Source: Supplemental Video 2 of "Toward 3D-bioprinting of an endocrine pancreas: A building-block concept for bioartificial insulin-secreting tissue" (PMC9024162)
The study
The authors 3D-print building blocks for an insulin-secreting implant, combining a polycaprolactone shell with a hydrogel core that holds living cells, and test the cells in culture, on chick membranes and in computer simulations.

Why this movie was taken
It follows living cells inside the printed gel. Rat insulin-secreting INS-1 832/3 cells were mixed into gelatin methacrylate hydrogel with laminin-411, bioprinted as grids, and UV-cured (2 s, 405 nm). Imaging was on day 3 after printing at 37.5°C and 5% CO2. It is a single grey brightfield panel with no fluorescent marker; each image is a full-focus composite of a z-stack (74 planes, 2.2 µm apart). Images were taken every 5 min at 328 time points (about 27 h); this file has 248 frames, so it may not cover the whole series or may be resampled. A scale bar (20 µm) and a clock starting at 0:00 are at bottom right.

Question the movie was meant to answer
How do the cells enclosed in the printed hydrogel behave over time?

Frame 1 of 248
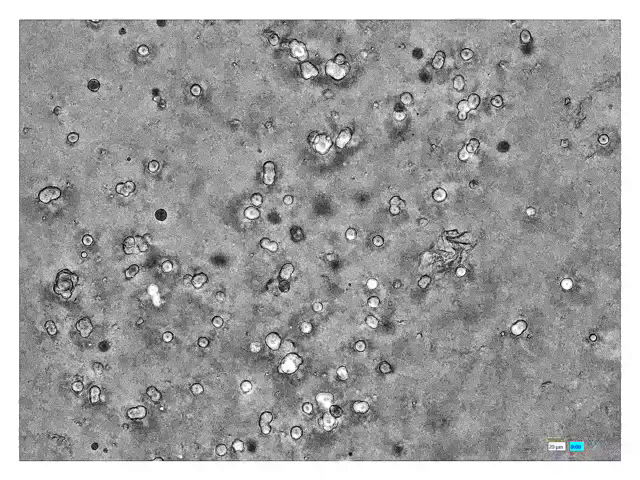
INS-1 832/3 cells, a dividing rat insulinoma line that secretes insulin in response to glucose, sit here inside a soft printed gel. Light-cured gelatin methacrylate forms a covalent mesh that holds each cell in place, yet its gelatin chains keep integrin-binding and protease-cleavable sites. The added laminin-411 supplies a cue resembling the basement membrane beta cells normally contact. From other work, beta cells secrete better when coupled to neighbours through E-cadherin and connexin-36 junctions, so whether isolated cells can become clusters matters for an implant. The movie asks whether cells survive, divide, move or die in this confinement.

On day 3 the cells are dispersed through the depth of the gel, mostly as singles and pairs, with a few compact groups of several cells. Nearly all are round or oval with smooth, sharp, refractile edges and no spreading or long protrusions, as expected where the mesh presses on every side. The pairs and lobed groups, with flattened contacts, are probably daughters held together since printing, though cells printed as clumps would look the same. A few dark, grainy bodies may be dying cells, but brightfield alone cannot establish viability. The wrinkled patch among the cells is probably a gel fold or foreign fragment.

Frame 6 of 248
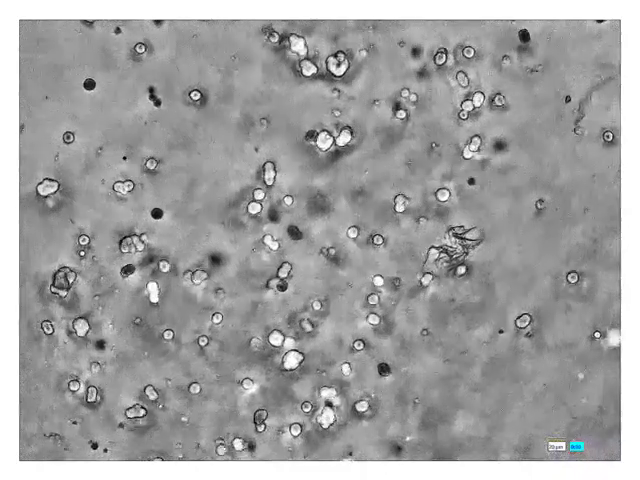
The cells stay confined: singles, pairs and clusters keep their neighbours, most stay round or lobed, and none extends a protrusion or clearly divides. Their small displacements are shared with nearby cells, outward toward both sides of the field and slightly upward on the right. This points to the gel relaxing or swelling, probably as it settles under culture conditions, with the mesh carrying the cells rather than the cells migrating. So short an interval says little about slower motility or growth.

Several scattered cells darken while keeping a similar outline, including one near the lower central cluster, and one single becomes ragged and indistinct. Much of this happens almost together, so a change in gel height or in the planes chosen for the composite is likelier than synchronous death, though loss of membrane integrity in individual cells remains possible. This weakens the earlier suggestion that dark bodies are dying cells; persistent shrinkage or fragmentation would be better evidence.

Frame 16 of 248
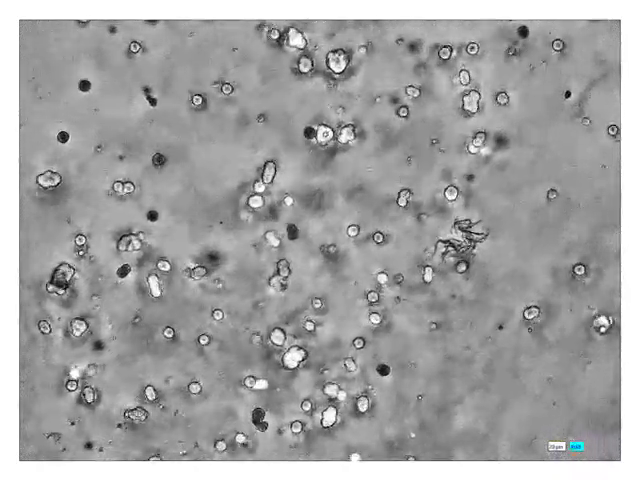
The gel is still relaxing and carrying its cells. Cells on both flanks keep shifting outward, and those on the right also rise, while neighbours mostly hold their order. Two round cells appear in previously empty gel, one toward the upper right and one beside an upper-left single. With no parent cell next to either, they probably entered the imaged depth as the gel moved vertically, and are not new daughters.

A pair near the lower edge darkens abruptly and stays dark without shrinking, as do two singles on the left, while the dark cell touching a central pair becomes pale again. That reversal favours focal depth as the main cause of darkness, although persistently dark cells could still be dying.

The clearest candidate for cell behaviour is an upper-right trio, whose separate round cells draw into one lobed body and stay that way. This may be cadherin-mediated compaction, or simply overlap after the cells shifted in depth. No division or spreading is clear.

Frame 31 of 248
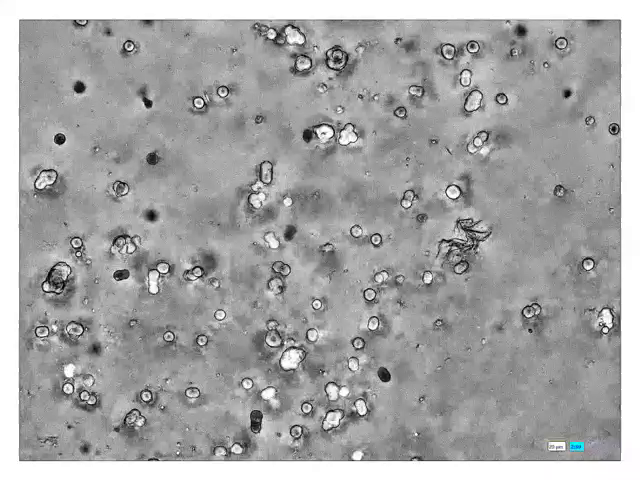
The gel-held cells now give the first good evidence of division. In the lower left, a round single lengthens, turns ragged for about a quarter of an hour, then settles as a two-lobed body that persists. The whole change takes roughly 25 minutes, a pace and order that fit anaphase elongation, membrane blebbing and cytokinesis, with the mesh holding the daughters side by side. The two-lobed oval further left is a weaker case: it already looked like a pair at the start, and here it twists and turns until its two round cells are plainly seen, so it probably pivots rather than divides. An oval cell toward the right flank also becomes a clear doublet, where division and rotation cannot be told apart.

The lobed upper-right group smooths into one oval, which strengthens the case for compaction, probably through cell–cell adhesion. A left-hand pair overlaps more, which may be compaction or rotation.

Several dark bodies persist without shrinking, and some lengthen or realign, so darkness remains poor evidence of death. Cells on both flanks are still carried outward by the gel, and none visibly spreads or crawls.

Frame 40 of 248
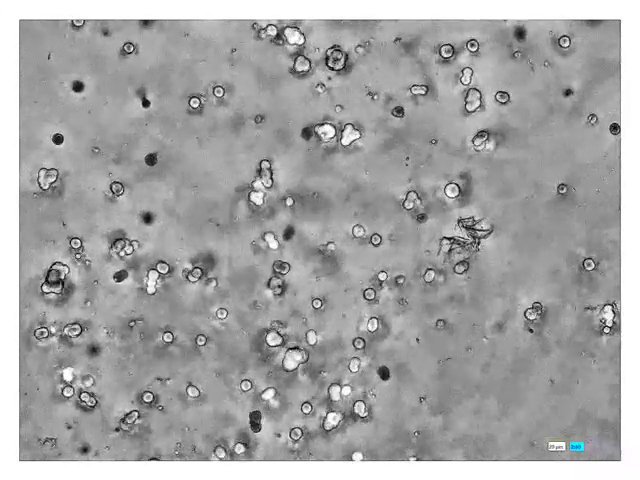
The cells keep changing shape within clusters while the gel holds them in place, which fits active contractility and adhesion under confinement. At centre-right, a faint third lobe comes into view beside a doublet partway through the interval and stays. It is blurred and pale while the two original cells keep their size, so it is more likely a hidden neighbour entering the sampled depth than a new daughter. An upper-right oval cell lengthens and narrows slightly at its middle, a possible early cytokinesis. A smooth central oval acquires distinct lobes late on, suggesting division or loosening of tightly packed cells.

The upper-right group I described as compacting becomes notched again, so its smooth outline was not stable compaction; reversible rounding, rotation or a new division remains possible. One overlapping pair right of centre resolves early into a single round cell, probably because its partner left the sampled depth or was hidden.

The lower-left daughters remain together, supporting the division reading. The gel's outward drift continues but is slower, and no cell visibly crawls.

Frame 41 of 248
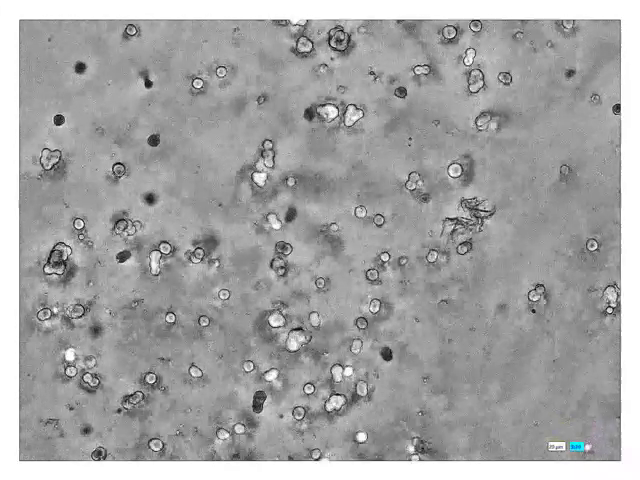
The gel and its cells jump together in one step: cells across the field move toward the upper edge by about the same amount, and the wrinkled patch moves with them. Cells leave at the top and enter at the bottom, but spacing is preserved. Such a rigid shift fits slippage of the construct or a stage correction, unlike the earlier gradual outward drift. It says nothing about cell motility, and the newcomers at the lower edge are not daughters.

The upper-right oval cell that had narrowed at its middle now has two clear lobes, strengthening the case for cytokinesis. A left-of-centre chain of three round lobes smooths into a rod with a shallow waist, possibly through adhesion and cortical tension, though a tilt or change of focal depth could do the same. Nearly all cells look paler in this frame, because the whole image loses about a tenth of its contrast, so fading of individual cells here is not a sign of dying or of a change in depth. The lower-left candidate daughters remain touching, and the dark bodies neither shrink nor fragment.

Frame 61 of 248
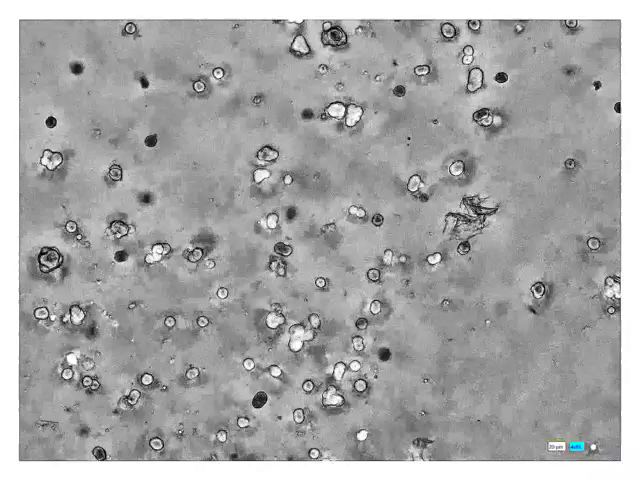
Several clusters are now drawing themselves together, which fits cell–cell adhesion and cortical tension pulling cells into rounder aggregates. The long group at the left flank shortens late in the interval into a compact, round rosette, the trio near the wrinkled patch becomes a smooth oval, and two stacked cells left of centre merge early into one broad oval and stay that way. Rotation could hide a lobe, but so many groups rounding makes active compaction more likely.

Division probably continues too: above centre, a round single becomes ragged, then resolves into a touching doublet that persists. Singles left of the patch also become two-lobed. The upper-right doublet stays paired, supporting its cytokinesis.

Compaction is not one-way: the large lower-central cluster opens into lobes and meets a neighbour, and the rod I described as smoothing is lobed again. The dark two-lobed body below it gradually shortens to an oval, from compaction, rotation or shrinkage, so its viability remains unclear.

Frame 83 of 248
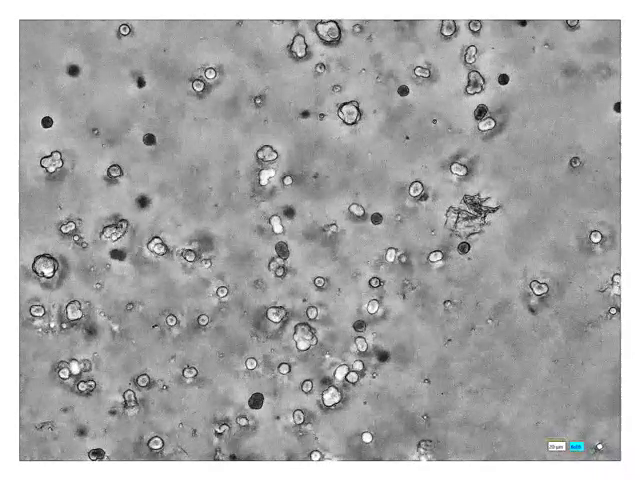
The gel-held cells are now merging into larger aggregates, so the mesh does not fix every cell among its original neighbours. Above centre, two adjacent clusters join early into one body, which rounds up and stays round to the end of the interval. The chain left of centre also tightens into a compact group, and the left-flank rosette persists, so compaction holds here for well over an hour. Cadherin adhesion and cortical tension probably drive this, with cells bending or cleaving the local gelatin.

Some cells also move locally: right of the lower-central cluster, a single closes the gap to a nearby pair and now touches it, a displacement its neighbours do not share. This qualifies my earlier statement that cells are only carried by the gel.

Division is clearest on the left. An isolated round single keeps its outline until mid-interval, then lengthens and pinches in two within about 10 minutes. The young pair swings briefly so that one cell overlies the other, which makes it look round and dark, and then lies side by side as a touching doublet that persists. The doublet above centre has smoothed into an oval, fitting daughters that re-adhere after cytokinesis, though rotation could look similar. Most dark bodies remain unchanged.

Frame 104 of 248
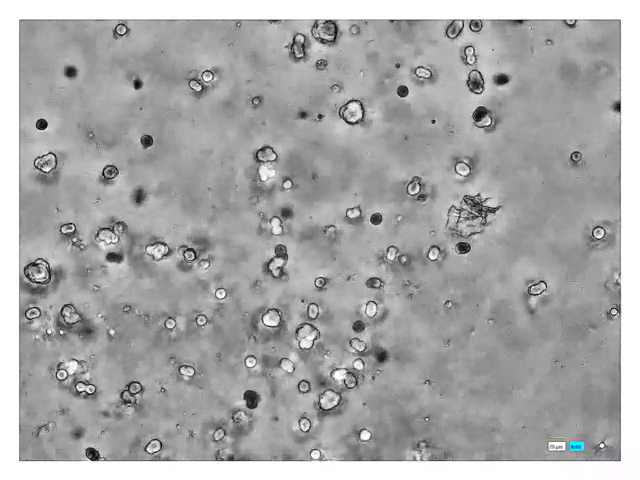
The gel-held cells continue to divide, and one case shows the steps well. The lower partner of the upper-left pair stays round, then stretches into two parts within about 5 minutes. Both halves look ragged and blebbed for roughly 25 minutes, then smooth into a two-lobed oval that persists. This order fits anaphase elongation followed by blebbing during cytokinesis. In collagen gels, single cancer cells make room for this elongation by pushing on the matrix (PMC7887597), and something similar may happen here. By contrast, an oval cell low in the field kinks into a crescent in single frames and returns to an oval, so it gives no firm sign of division.

Aggregation also continues. The four-lobed group at the left flank smooths into one compact body and stays so, the two stacked groups above centre close their gap, and a lower-left round cell gradually comes to touch its elongated neighbour, probably by cell traction through locally softened gel. Compaction remains reversible: the compacted group left of centre lengthens into lobes again.

Several dark cells change shape: one beside the upper-right cluster and one near the centre widen into ovals. Depth or rotation could explain this, but they do not fragment, so death remains unproven. The gel's outward drift persists.

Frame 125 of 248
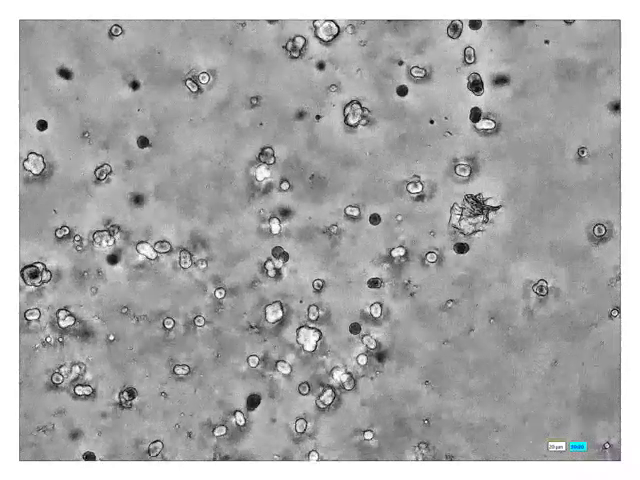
Cells within the larger aggregates are loosening and rearranging, so their compaction is dynamic. The left-flank group bulges into separate lobes by mid-interval, as does the group above it. The rounded body above centre opens more gradually. Rounding for mitosis, or shifting cortical tension and adhesion, could push cells outward, though brightfield cannot separate these. In the chain left of centre, one cell bulges out and ends as an oval beside the rest, probably moving by local traction or pushed by a dividing neighbour.

Between the left-hand groups, a dark-centred round body opens within about a quarter of an hour into two or three lobes and later settles as a doublet. It was the pair whose cells had overlapped earlier, so this is either the pair coming apart again or one member dividing. A ragged cell in the lower field alternates between round and two-lobed before ending as an oval, which fits late cytokinesis or a turning pair.

Near the centre, a second dark lobe emerges beside a dark single, at its border with the cluster below. If this is division rather than a cluster cell coming into view, some dark bodies are alive, further weakening darkness as a sign of death.

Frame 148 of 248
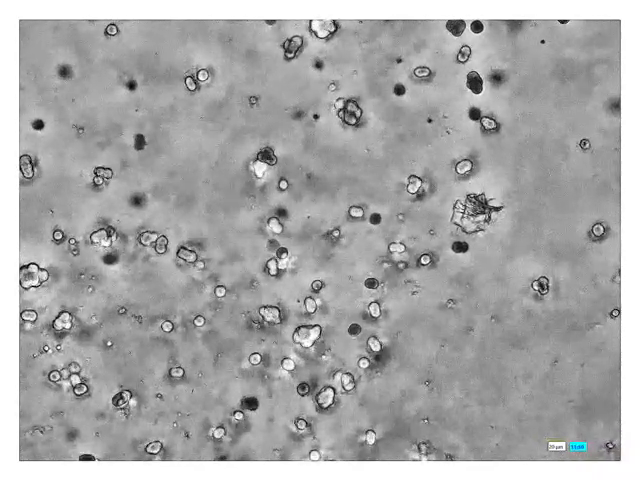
The gel-held cells are pivoting and re-docking, so small groups join without long-range crawling. Left of centre, an upright two-lobed body turns steadily until it lies almost flat, while the oval cell beside it swings upright and closes onto the elongated cell next to it. In the lower left, the paired cells tilt late on and meet the loose group above, forming one chain. Cell traction within softened or partly cleaved gel is the likely driver. This visible turning also means some of my lobe-count changes may be rotation.

Division probably continues. Above these cells, a doublet stays two-lobed for most of the interval, then becomes a trio. The isolated right-flank group rounds into an oval, then opens into a rosette, as a mitotic member could cause. A dark single in the upper left gains a second lobe and stays elongated, further evidence that some dark bodies are alive.

The left-flank rosette keeps opening, while the group above it draws into a narrow oval.

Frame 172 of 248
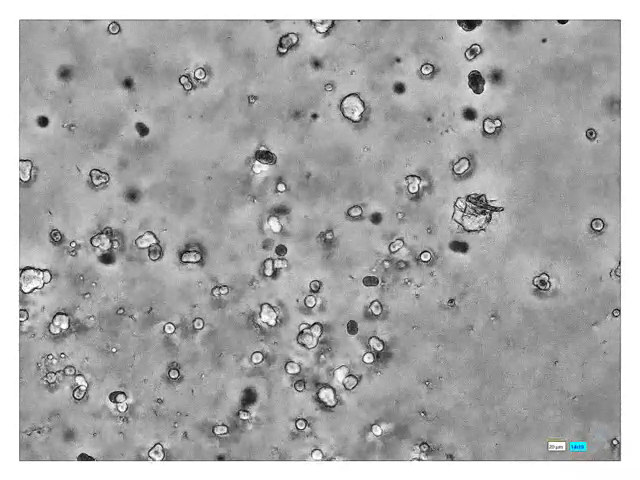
The confined INS-1 cells keep dividing, and one case is unusually clean. Left of centre, an isolated round cell keeps its outline for almost the whole interval, then lengthens and becomes two smaller, touching round cells within about 10 minutes. With no neighbour to overlap it, cytokinesis is the best reading. A dark single right of the lower-central cluster also becomes two-lobed in the second half, then turns upright, further evidence that some dark bodies are alive.

Meanwhile, aggregates exchange states. The lobed rosette above centre rounds into one smooth body within about an hour and stays so; the opening left-flank rosette also smooths, and the upper-left trio fuses its outline. The lower-central cluster instead separates into distinct lobes. Because neighbours change oppositely, local adhesion and cortical tension probably drive this, rather than a gel-wide change.

A lower-left doublet and an upper-right oval each become round, probably turned end-on, though mitotic rounding is possible. At the very end, a pale single in a lower-left group starts to bleb around its edge. No cell visibly spreads.

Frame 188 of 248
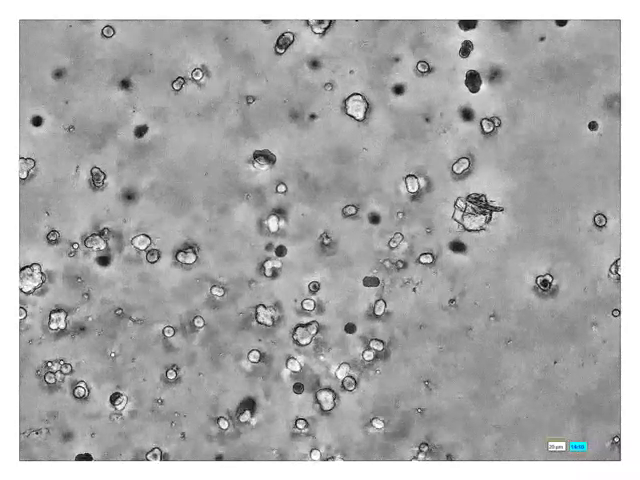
The confined INS-1 cells are mainly drawing together again. The clean doublet left of centre loses its cleft within about half an hour and stays a smooth oval, as expected if new daughters re-adhere after cytokinesis. The lower-central cluster, loose at the start, fuses its outline midway and remains compact, while the trio left of the wrinkled patch smooths into an oval. Cadherin adhesion and cortical tension probably drive this, although the cluster just above stays lobed, so timing remains local.

One pale single in the lower left behaves differently. Its blebbing edge turns spiky and angular for about 20 minutes, then the cell rounds up again without two clear daughters. This could be a failed or hidden division, or membrane injury. Small round bodies beside this group keep closing on it while its cells hardly move, probably drawn in by cell traction or local gel contraction.

Contacts are not all stable: left of centre, the elongated cell rounds up and its docked neighbour separates late. The dark two-lobed body right of the lower-central cluster turns round early and stays so, probably end-on, which weakens my use of it as evidence of division and viability. A single below-left of the patch becomes elongated, a possible new division. A lower-central single darkens persistently without fragmenting, so death remains unproven.

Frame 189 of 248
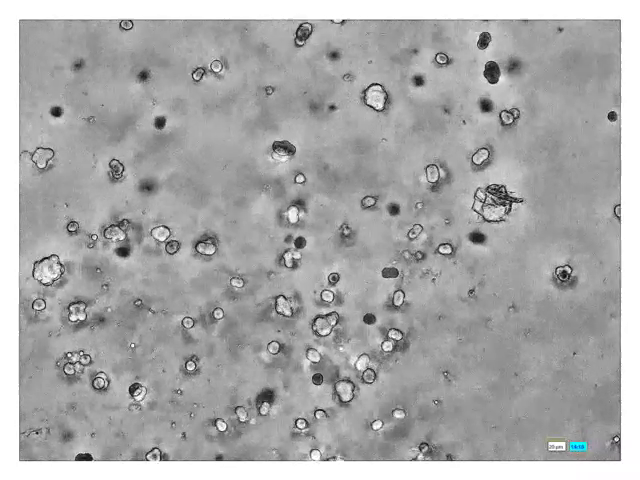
The cells and gel show no clear biological change in this single step. Nearly the whole field jumps together, sideways toward the right flank and slightly upward. The wrinkled patch, the clusters and the dark bodies all move by about the same amount and keep their spacing and shapes. As at the earlier jump, this fits a stage correction or slippage of the construct, not migration.

Along the lower edge, several cells seem to appear twice, once shifted and once in their old place. That strip has probably not updated with the rest of the image, so the extra cells are not daughters.

The shift brings the left-flank groups more fully into view. One is a large, many-lobed rosette and the group above it is clover-shaped, so both are still multicellular aggregates with visible cell outlines. The lower-central cluster stays joined, and the re-adhered doublet left of centre remains a smooth oval.

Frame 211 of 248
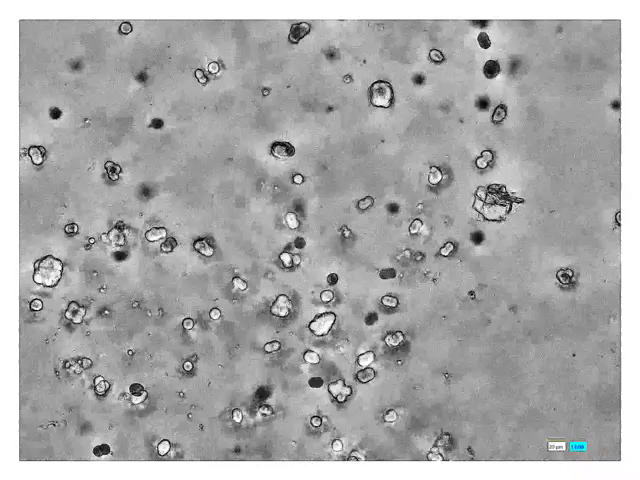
The confined INS-1 cells keep dividing, and the cleanest case is an isolated single just left of the lower-central cluster. It stays round for about half the interval, then within about 10 minutes lengthens and separates into two smaller cells, which draw back together and stay paired. The dark single below that cluster also becomes two-lobed at the very end. If this is cytokinesis, that cell is alive, so its darkness probably reflects focal depth rather than death. The dark body to the right of the cluster is oval and then lobed again, which supports a doublet that had turned end-on.

Cell loss now looks likely too. In the lower left, the pale group whose edge cell had blebbed collapses within about 15 minutes near the end: its round outlines break up, leaving a smaller chain of irregular bodies. This fits death and fragmentation better than rotation, although brightfield cannot say how the cells died.

Aggregates again change in opposite directions. The lower-central cluster draws its lobes into one smooth, tapered body, and a pair to its right fuses into a compact group late on. The group below opens into a clover, so control still looks local, probably through adhesion and cortical tension.

The doubled cells along the lower edge are gone, confirming they were not daughters.

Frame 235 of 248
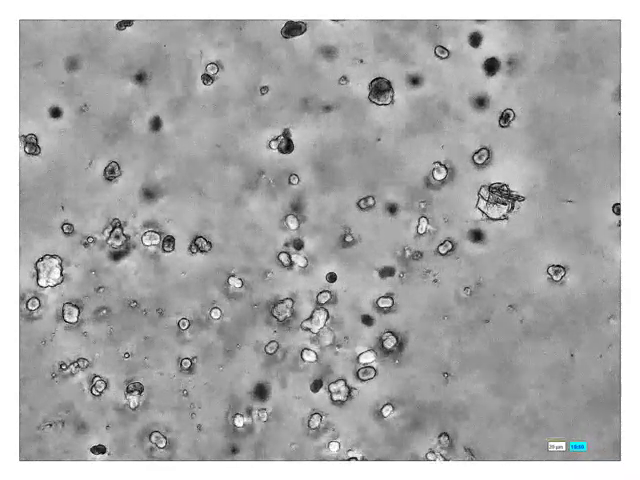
The tapered lower-central cluster loses one of its cells, the clearest sign of cell death so far. Its smooth outline breaks about a third of the way through, bulging into lobes within about 15 minutes. One lobe is then pushed out at its lower edge and stays smooth for roughly half an hour. It next turns grainy, and by the end it has separated as a swollen, pale, thin-edged body. This fits extrusion of a dying cell whose membrane has failed, although a cell dropping out of the sampled depth could also look pale. The rest of the cluster stays loose and irregular.

Division is less certain here. The single below the lower-central clusters turns dark-centred and lengthens gradually over more than an hour into an oval with a shallow waist. The abrupt pinching of earlier divisions is missing, and this body has looked oval before, so it may be a pair turning.

The oval group above centre opens late, and the group left of centre loosens and re-forms as a trio. Meanwhile the left-hand clover draws into a squarer, smoother body, so control of shape still looks local. The collapsed lower-left chain does not recover its round outlines. The dark two-lobed body turns obliquely early and stays whole, showing pivoting rather than fragmentation. The upper-right rosette darkens progressively without shrinking, so altered depth remains likelier than death.

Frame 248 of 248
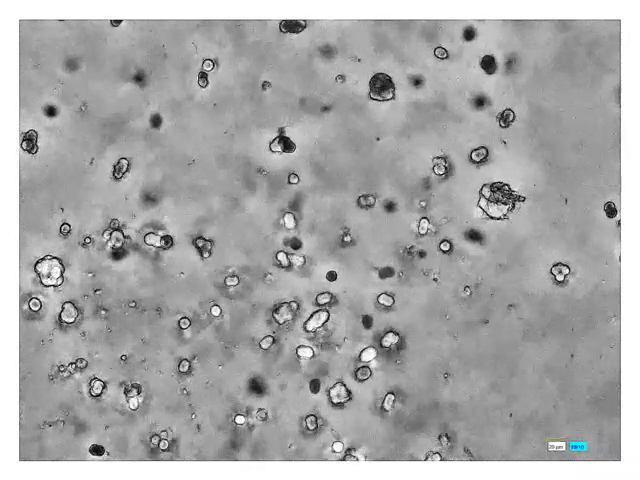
The pale body shed by the lower-central cluster disappears within about 20 minutes, leaving only scattered granules, which supports the reading that this cell died and broke up. The cells left behind then close ranks, drawing the cluster's lobes into a smooth, elongated oval over the next half-hour or so, probably through adhesion and cortical tension. Some of the earlier loosening may therefore have been the cluster expelling a member.

Other cells keep rearranging. In the lower left, a pair swings between round and two-lobed as it turns; around mid-interval one member goes ragged, and by the last frame at least three small, touching round cells are visible. Division of that member fits, although rotation or early fragmentation could look similar, and the movie ends too soon to tell. Left of centre, a dark cell quickly closes onto the neighbouring doublet and stays in contact, while the right-flank group opens into a clover.

Across the movie, the gel permits probable division, pivoting, local joining and some cell loss, but no cell migrates far or keeps a spread shape. Brightfield cannot show whether these groups are coupled or secreting insulin.

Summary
INS-1 cells live in a soft gelatin mesh that holds them but leaves room for local shape change. At the start they are mostly round singles, pairs and small clusters. The gel carries cells on both flanks outward, fastest on the right in the first 2.5 h and slowly on the left throughout. Probable divisions appear from about 1.5 h. The cleanest are isolated singles, near 6, 14 and 16.7 h: a round cell lengthens and pinches in two within about 10 minutes, sometimes after or before a spell of blebbing. The daughters stay together, probably held by the mesh and cadherin adhesion.

From about 5 to 7 h, neighbouring groups join and round up, and one cell closes onto a nearby pair. Around 10 h several aggregates loosen, and near 12 h cells pivot and re-dock. Cell loss shows late: a pale lower-left group collapses near 17.5 h, and between about 18 and 20 h the lower-central cluster sheds a cell that turns grainy, swells, pales and disappears before the cluster closes up. Whole-field jumps near 3.3 and 15.7 h are not migration.

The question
The movie answers the question partly. Many enclosed cells remain active over about 20 h: they probably divide (frames 61–83, 83–104, 148–172 and 188–211), compact and loosen (61–83, 104–125 and 188–248), and pivot or join neighbours (125–148). A few probably die (lower-left group, frames 209–212; cell shed by the cluster, 220–238). None migrates far, and only one cell briefly takes a spiky, angular outline (172–177).

Viability is not settled. Strongly bright bodies fall from about 20 to about 6 while dark area increases, and some cells pass from bright to ringed to dark to blurred. That order fits gel slowly moving through the imaged depth, so darkness alone is a poor sign of death. Some dark bodies also gain lobes. The two losses involve pale cells that break up, which is better evidence. Without nuclear or membrane markers, rotation and focal depth can imitate division or compaction, and drift prevents a reliable growth count. The movie gives no information on insulin secretion.

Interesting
First, aggregates switch repeatedly between smooth and lobed outlines. This could reflect changing cadherin adhesion and cortical tension, mitotic rounding that loosens contacts, or expulsion of a dying member, as the lower-central cluster suggests. I am fairly sure of the outline changes and unsure of the cause. Test by imaging labelled E-cadherin, myosin and nuclei in 3D with a membrane-integrity dye and a caspase reporter, with and without low-dose blebbistatin.

Second, cells pivot and close short gaps without visible protrusions, and small bodies are drawn toward one group. Cells may deform or cleave the gel locally, or be pushed by dividing neighbours. I am fairly sure of local movement, but contacts can be temporary and depth is hidden. Test by embedding beads for traction mapping and comparing protease inhibition with a stiffer gel.

Third, no cell keeps a spread shape, despite adhesive gelatin and laminin-411. The mesh may be too tight, or cell–cell adhesion may dominate. I am confident that lasting spreading is absent at this resolution, though fine protrusions could be missed. Test with a membrane reporter across gel stiffnesses, with and without laminin-411 or integrin-blocking antibody.

